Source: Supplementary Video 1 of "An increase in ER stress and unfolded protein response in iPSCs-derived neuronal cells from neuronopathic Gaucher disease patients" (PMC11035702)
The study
The authors differentiate human iPSCs from a healthy volunteer (control) and two type-3 Gaucher patients (GD3-1 and GD3-2, homozygous GBA1 L444P) into mixed neuronal and glial cultures, and compare their biochemistry and calcium handling.

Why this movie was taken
It is one of six calcium recordings. Cells on a coated 96-well plate were loaded with Fluo-8, a dye that brightens when intracellular calcium rises (shown in grey), and filmed by confocal microscopy in buffered saline. Caffeine (10 mM), a ryanodine receptor agonist, is added during recording; when is not stated. Some cultures were pretreated for 30 min with 40 µM cyclopiazonic acid, which blocks the ER calcium pump to deplete the ER store. The caption gives no cell line or treatment; by file order this is probably control cells without pretreatment, but that is unsure. Single panel, 332 frames; recording was at 2 frames per second, with no printed clock or scale bar.

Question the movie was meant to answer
Does Fluo-8 brightness change in these cells during the recording with caffeine and, if so, when, in which cells, and for how long?

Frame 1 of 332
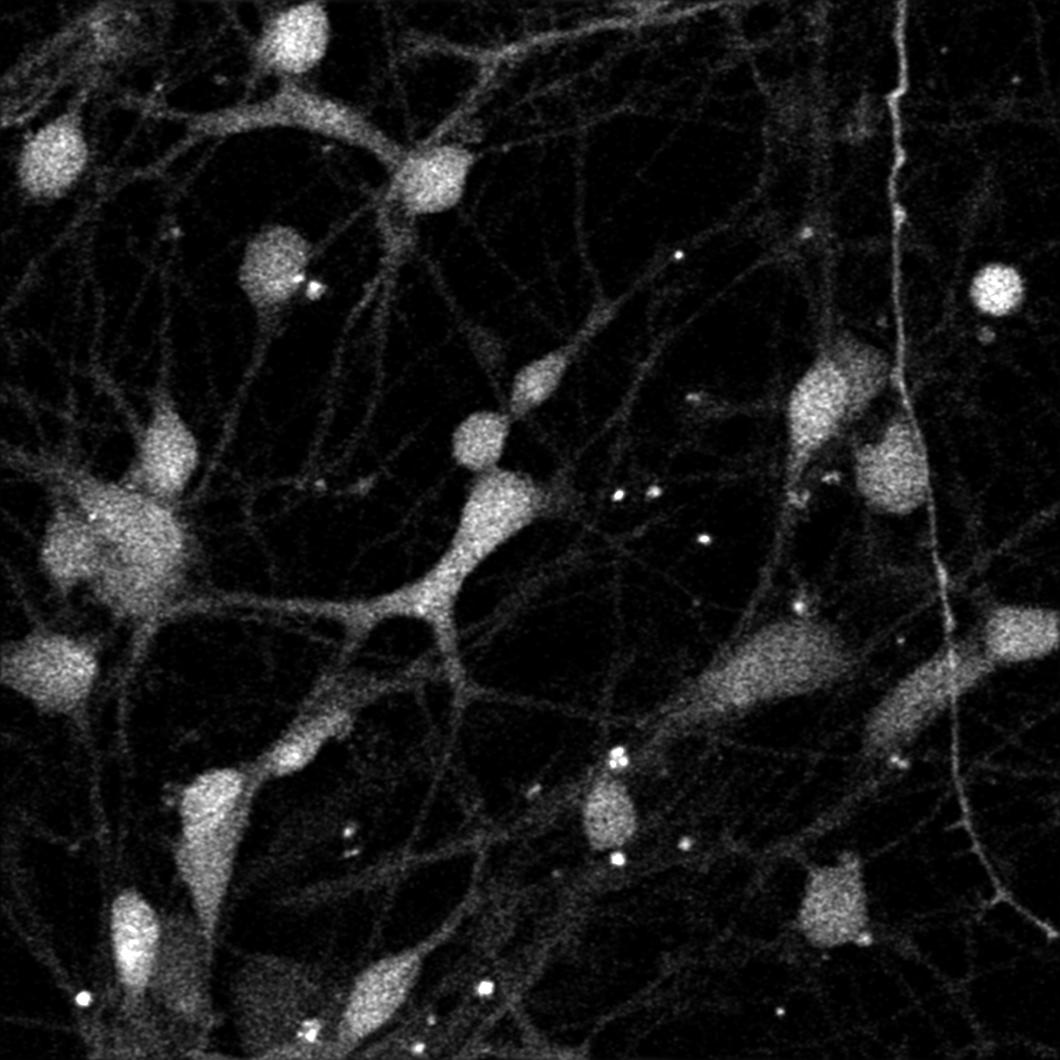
These human iPSC-derived cultures mix neurons with glia, and a network of cell bodies and fine, crossing processes has already formed. Compact somata drawn out into tapering or branching processes are probably neurons, while the broader, dimmer cells may be glia or lie partly out of the focal plane; Fluo-8 cannot identify cell type. In such cells, plasma-membrane pumps and exchangers and the ER pump SERCA normally keep cytosolic calcium near 100 nM while the ER lumen holds far more. Caffeine sensitises ryanodine receptors so that they open at resting calcium, so a rise in Fluo-8 would report store release, possibly amplified by calcium entry. This matters in Gaucher disease because glucosylceramide, which builds up when GBA1 fails, has been reported elsewhere to enhance ryanodine receptor release.

The cells look unstimulated for now: most somata carry moderate, fairly even Fluo-8 signal, without a few cells standing far above the rest. The differences between somata could reflect dye loading, cell thickness or resting calcium, which one frame cannot separate. One long, thin, beaded neurite, probably an axon, is brighter than its neighbours, through higher calcium or heavier loading. The isolated, bright round cell lacks processes and may be unhealthy. This frame is the baseline for each cell.

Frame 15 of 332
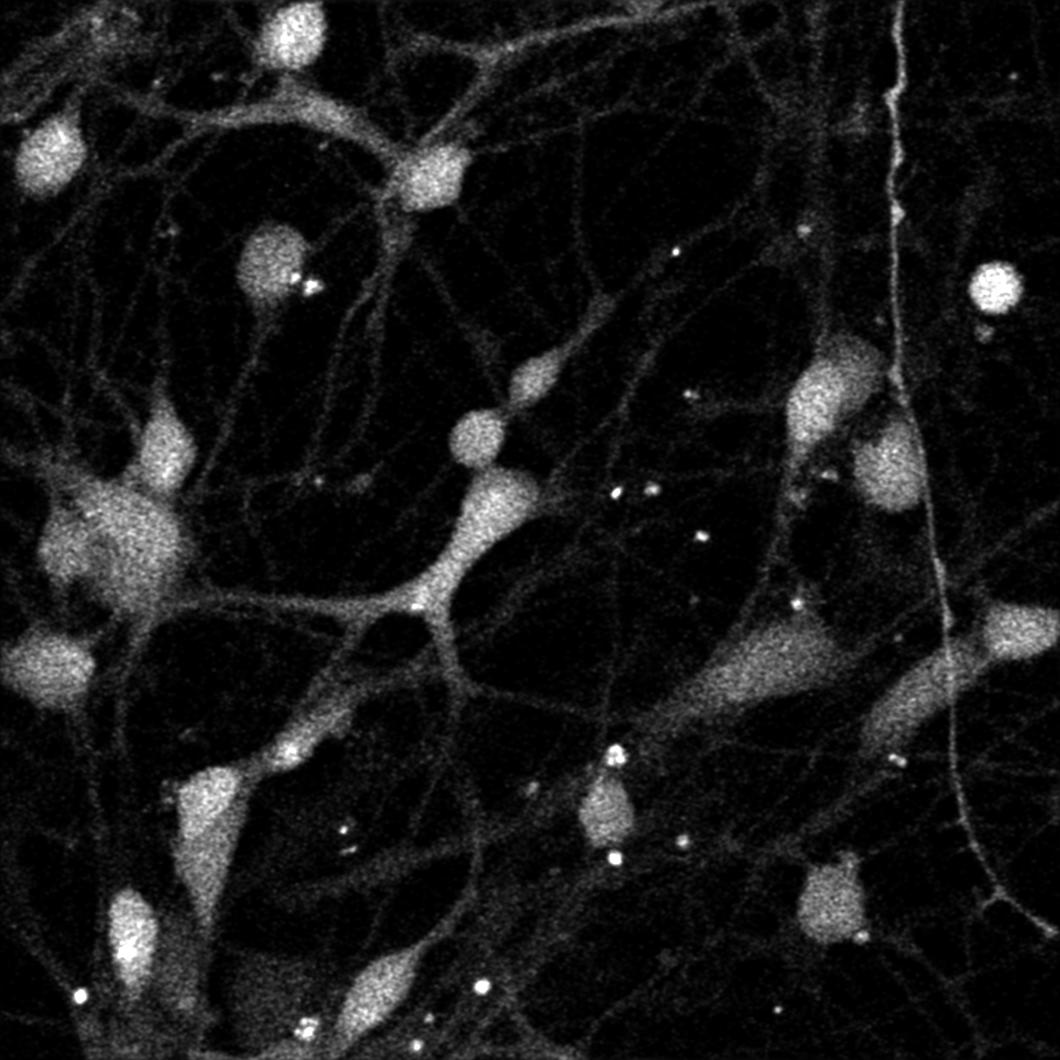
The cells hold their cytosolic calcium steady over these seven seconds: leak and entry are probably balanced by SERCA and the plasma-membrane pumps and exchangers. No soma or process shows a sustained Fluo-8 rise beyond frame-to-frame noise, including the branched cell and its neighbours near the centre, and no wave travels along the neurites. All cells lie still at first and are then displaced together over the last one to two seconds, so the well is being disturbed. The five companion recordings show similar jolts about 7-13 s in, some weaker, so this is probably the start of the caffeine addition, although nothing here reports the drug itself.

The network therefore shows no synchronous burst here. Bursts in cultured neurons usually raise somatic calcium for a second or more, so one should have been visible, whereas single action potentials could be lost in the noise. Either caffeine has not yet reached the cells or they have not had time to respond to it.

The beaded neurite stays about equally bright along its length, which argues against a passing spike and favours heavier dye loading or persistently raised calcium. The bright round cell shows no sustained change.

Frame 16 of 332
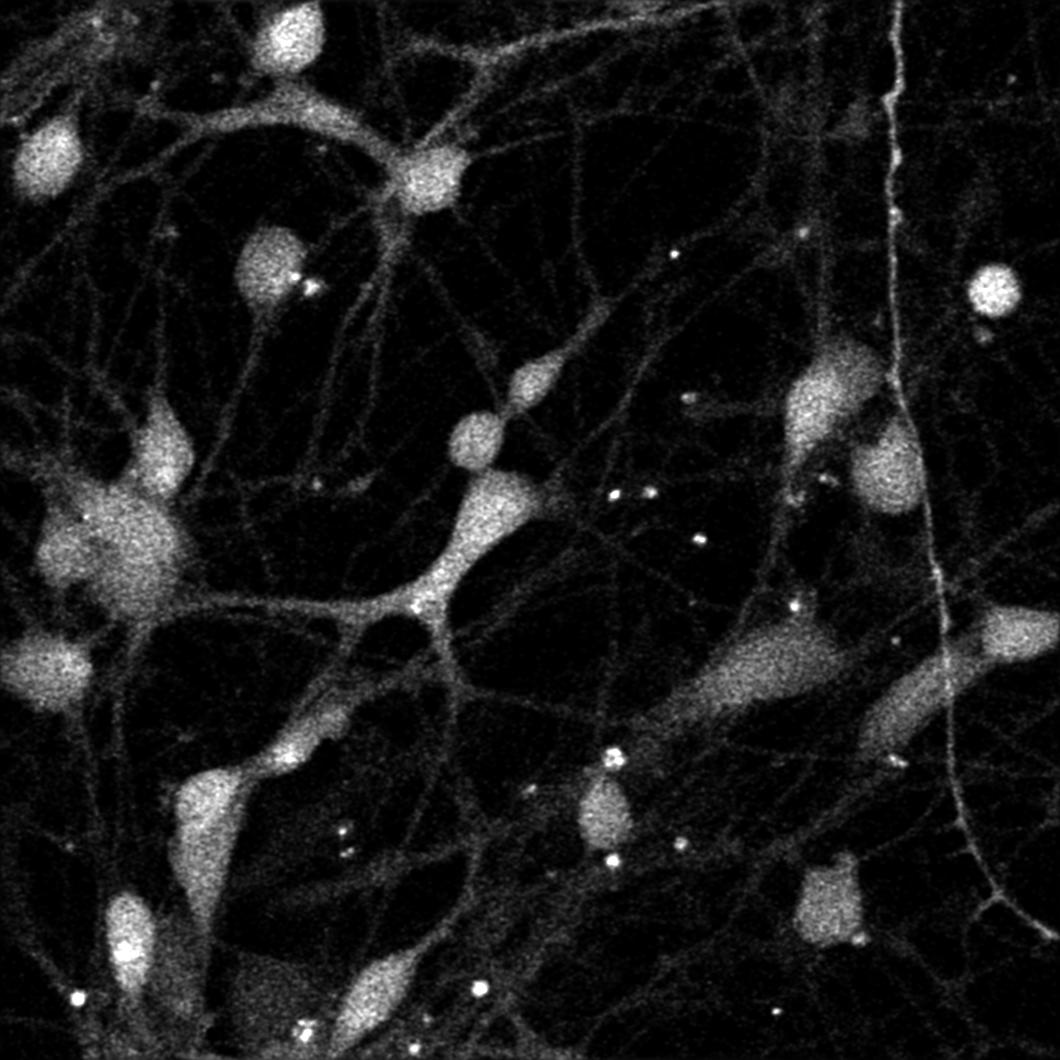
The cells stay at resting calcium across this half-second step: somata throughout the network, including the pear-shaped cell and the large cell beside it, keep the same Fluo-8 level within noise. Ryanodine receptors are therefore not yet releasing enough store calcium to raise the bulk cytosolic level.

Several thin neurites, and short side branches near the far end of the beaded neurite, are drawn slightly more crisply. That is better explained by a small change in focal plane than by calcium entering them, because all cells shift together and the somata from which some of these processes arise do not brighten. Liquid being added to the well could jolt the plate in this way, but that is a guess, and half a second would be too short to rule out a caffeine response that is still to come.

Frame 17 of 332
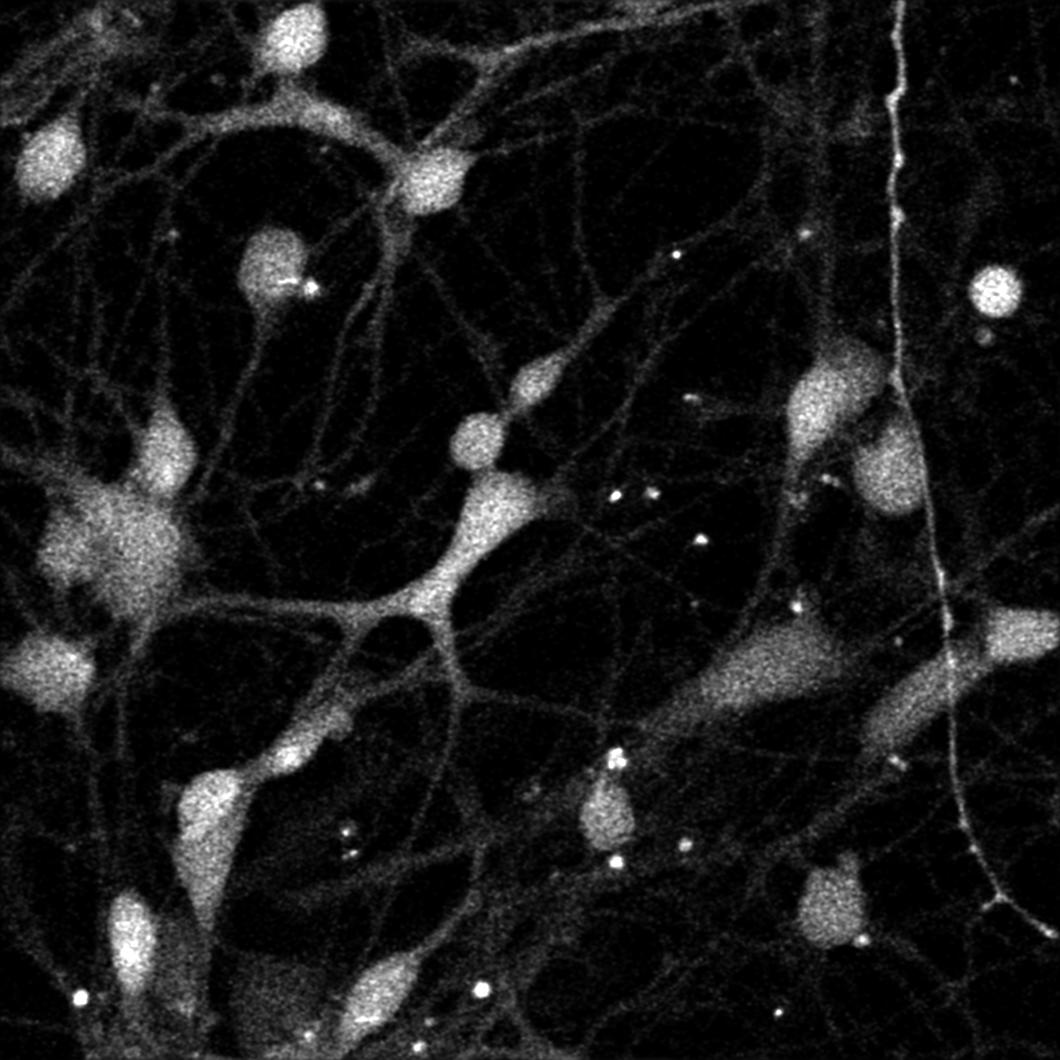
Most cells may now begin a small, shared calcium rise, just as the field settles from its jolt. Within this half second roughly six in ten somata become more than 5% brighter than at the start, and the typical gain is about 7%: the branched cell and the pear-shaped cell gain around 10%, the large cell only a few percent. A caffeine response would be expected to begin in many cells together like this. The alternative is optical: the isolated, probably unhealthy round cell brightens too, so a changed focal plane, or an effect of the added solution on the dye, could produce part of it. A gain that differs between cells is not a simple change of illumination.

The beaded neurite changes shape at the same time. Its fine side branches fade while its distal swellings begin to round up and brighten and the shaft between them barely changes, which focus alone explains poorly. In cultured hippocampal neurons a puff of buffer alone can induce axonal swellings within seconds, through mechanosensitive TRPV4 calcium entry (PMC7886671), so the disturbance of adding liquid could act here as well as caffeine.

The tiny spots on the branched cell and the large cell fluctuate too much to be called local release events.

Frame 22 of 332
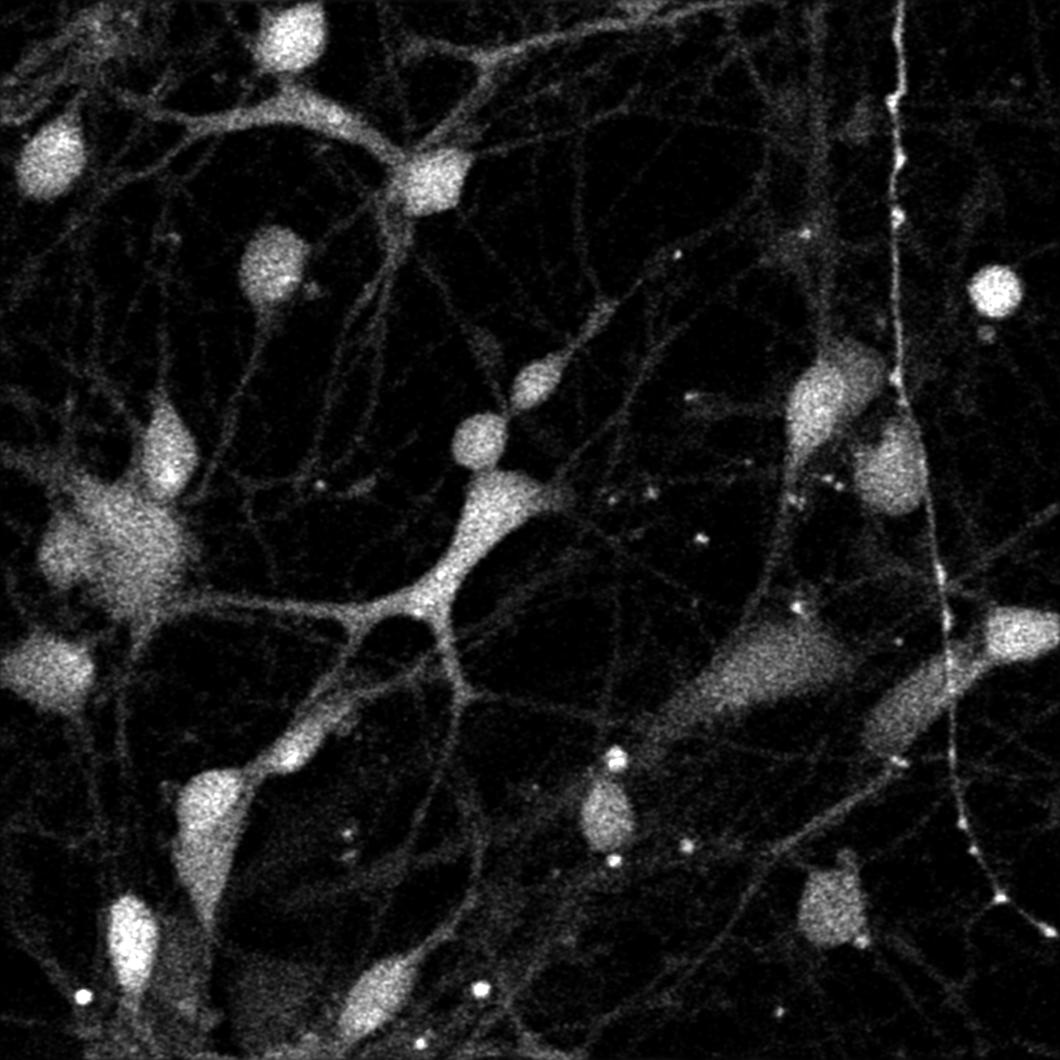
Two somata now begin strong calcium rises on top of the small shared brightening, within about two seconds of the jolt. The soma cut off by the field edge gains roughly a third over its starting level by 10.5 s, and the spindle-shaped soma near the lower edge gains more than a tenth. A long, thin process that runs on from beside the edge soma brightens along its length with it, so it is probably that cell's own neurite carrying the same signal. Most other somata stay roughly 7% above their start without climbing further, while the paired somata and the large cell hardly change. The timing fits caffeine-evoked ryanodine receptor release that is strong in a few cells and weak or absent in the rest, but disturbed membranes could also admit calcium.

The beaded neurite's swellings brighten sharply, the distal ones by up to twofold, and become more compact, while the shaft between them stays level. This looks like local calcium rises in axonal varicosities combined with reversible beading.

One rounded soma loses a very bright spot and short streak at its edge within half a second. Its sharp, streaked shape fits a dye-filled vesicle or fragment that was moved, perhaps by the added liquid, rather than a release event, because the signal did not spread into the soma.

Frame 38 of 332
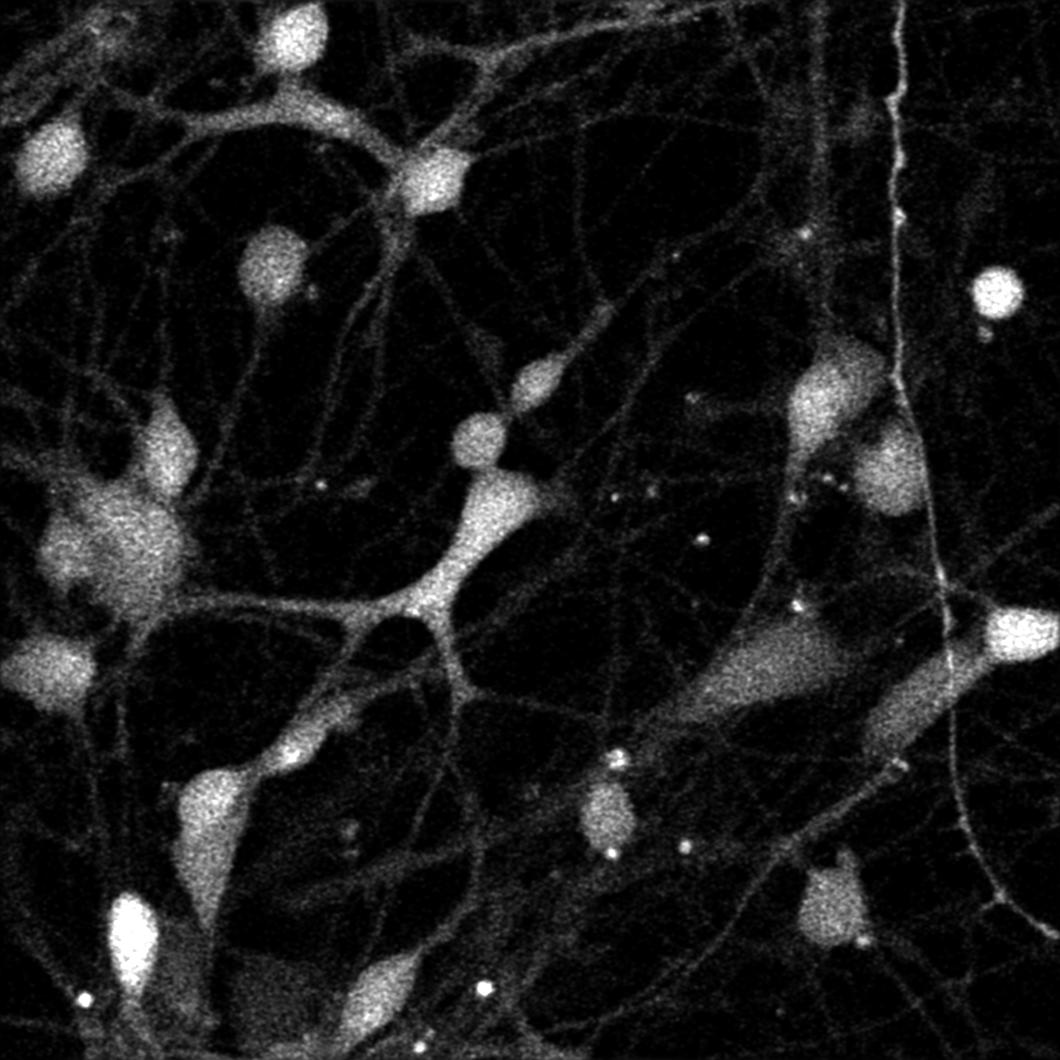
The two responding somata complete a large calcium rise while the rest of the network begins to subside. The spindle-shaped soma reaches the detector's ceiling by about 12 s. The soma at the field edge climbs over several seconds to about 70% above its starting level, and its long process brightens with it before fading slightly. Their shared onset, within a second or two of each other and of the jolt, favours one common trigger, probably caffeine, over coincidence. A ramp over seconds that is then held suggests store release or entry outpacing clearance, rather than a single spike.

Most other somata stay only a few percent above their start and drift back down. The branched cell is an exception: it remains about a tenth above its starting level, so it probably makes a weak, slow response of its own. Brightness cannot show whether the calcium comes from stores or from outside.

The beaded neurite's swellings lose most of their extra signal over these eight seconds and become less compact, while the shaft keeps its level. Calcium in the varicosities is therefore probably being cleared as the beads relax. Focus loss would be expected to change the shaft as well.

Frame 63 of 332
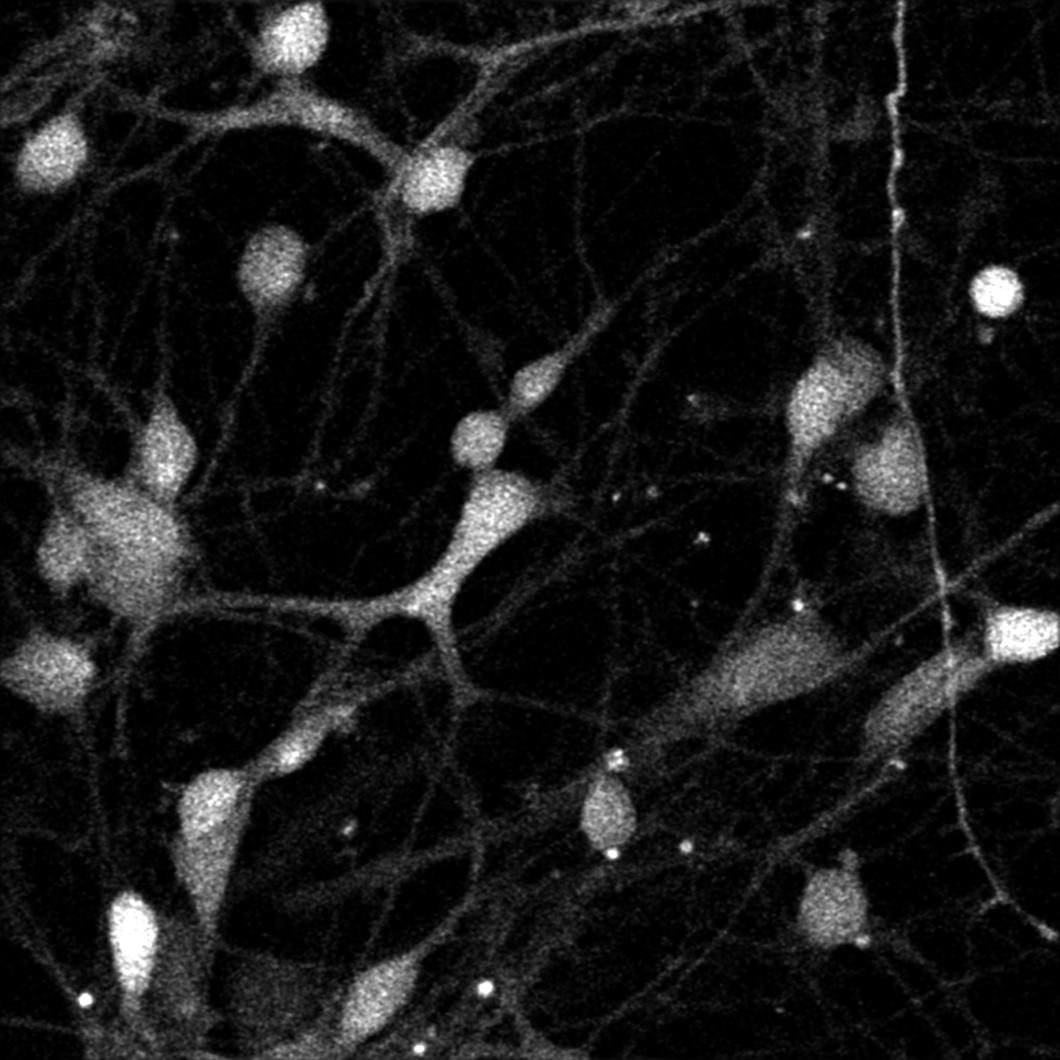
The two strong responders now hold a raised calcium plateau: the spindle-shaped soma stays saturated and the soma at the field edge stays about 65-70% above its starting level, dipping slightly by 31 s. Supply and clearance are probably close to balance in both, although saturation could hide further change in the spindle-shaped cell. Neither shows the quick peak and fall of a brief release.

A third event begins in a process rather than a soma. The long process that crosses the beaded neurite brightens by well over half within about three seconds from 20 s, along its whole visible length and without a resolvable front, then starts to fade. Neighbouring neurites and somata do not brighten with it, so this is probably calcium entering during firing of a cell whose soma is not identified, not a change of focus.

The branched cell holds its slight elevation and then eases back, and the small brightening of most other somata keeps fading. The swellings of the beaded neurite are back near their starting brightness. About 31 s in, the network has answered with a few strong responders and, at most, a weak response elsewhere, rather than a burst.

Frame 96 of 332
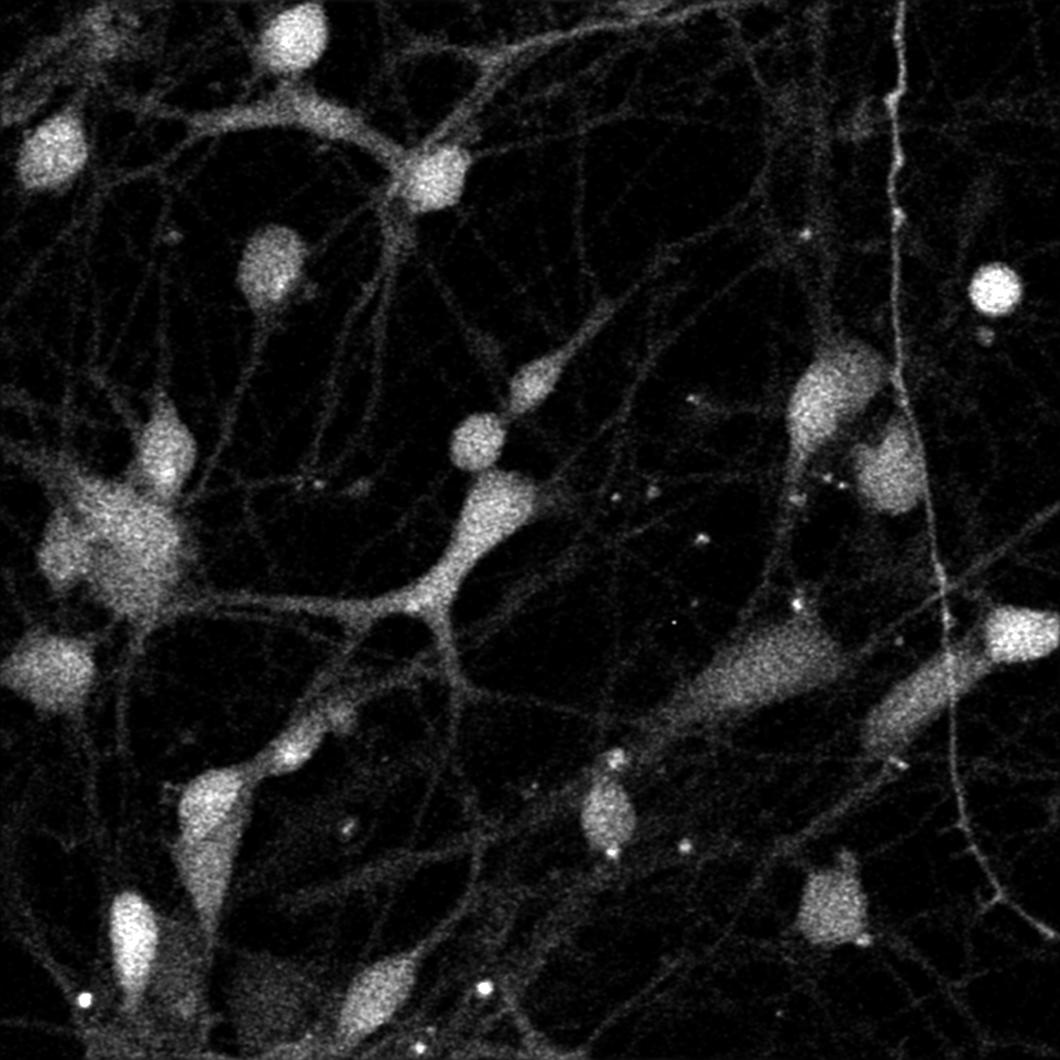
The two strong responders are now slowly lowering their cytosolic calcium, as clearance by SERCA, plasma-membrane pumps and exchangers, and perhaps mitochondria, begins to outpace supply. Over these 16.5 seconds the spindle-shaped soma comes out of saturation until internal shading shows again, and the soma at the field edge dims by about a tenth. Both remain bright, so recovery is partial. What looked like a steady plateau was therefore the top of a slow transient lasting tens of seconds, much longer than a single action potential's calcium signal.

Other cells wind down as well. The branched cell loses about an eighth of its signal and drops below its starting level, the long process crossing the beaded neurite falls back most of the way, and the small shared brightening of the other somata has nearly gone. Some slow bleaching may contribute, but it cannot account for losses that differ so much between cells.

The dim, elongated cell next to the edge soma is slightly brighter, which could be a weak calcium rise or a focal change. The beaded neurite shows no travelling front.

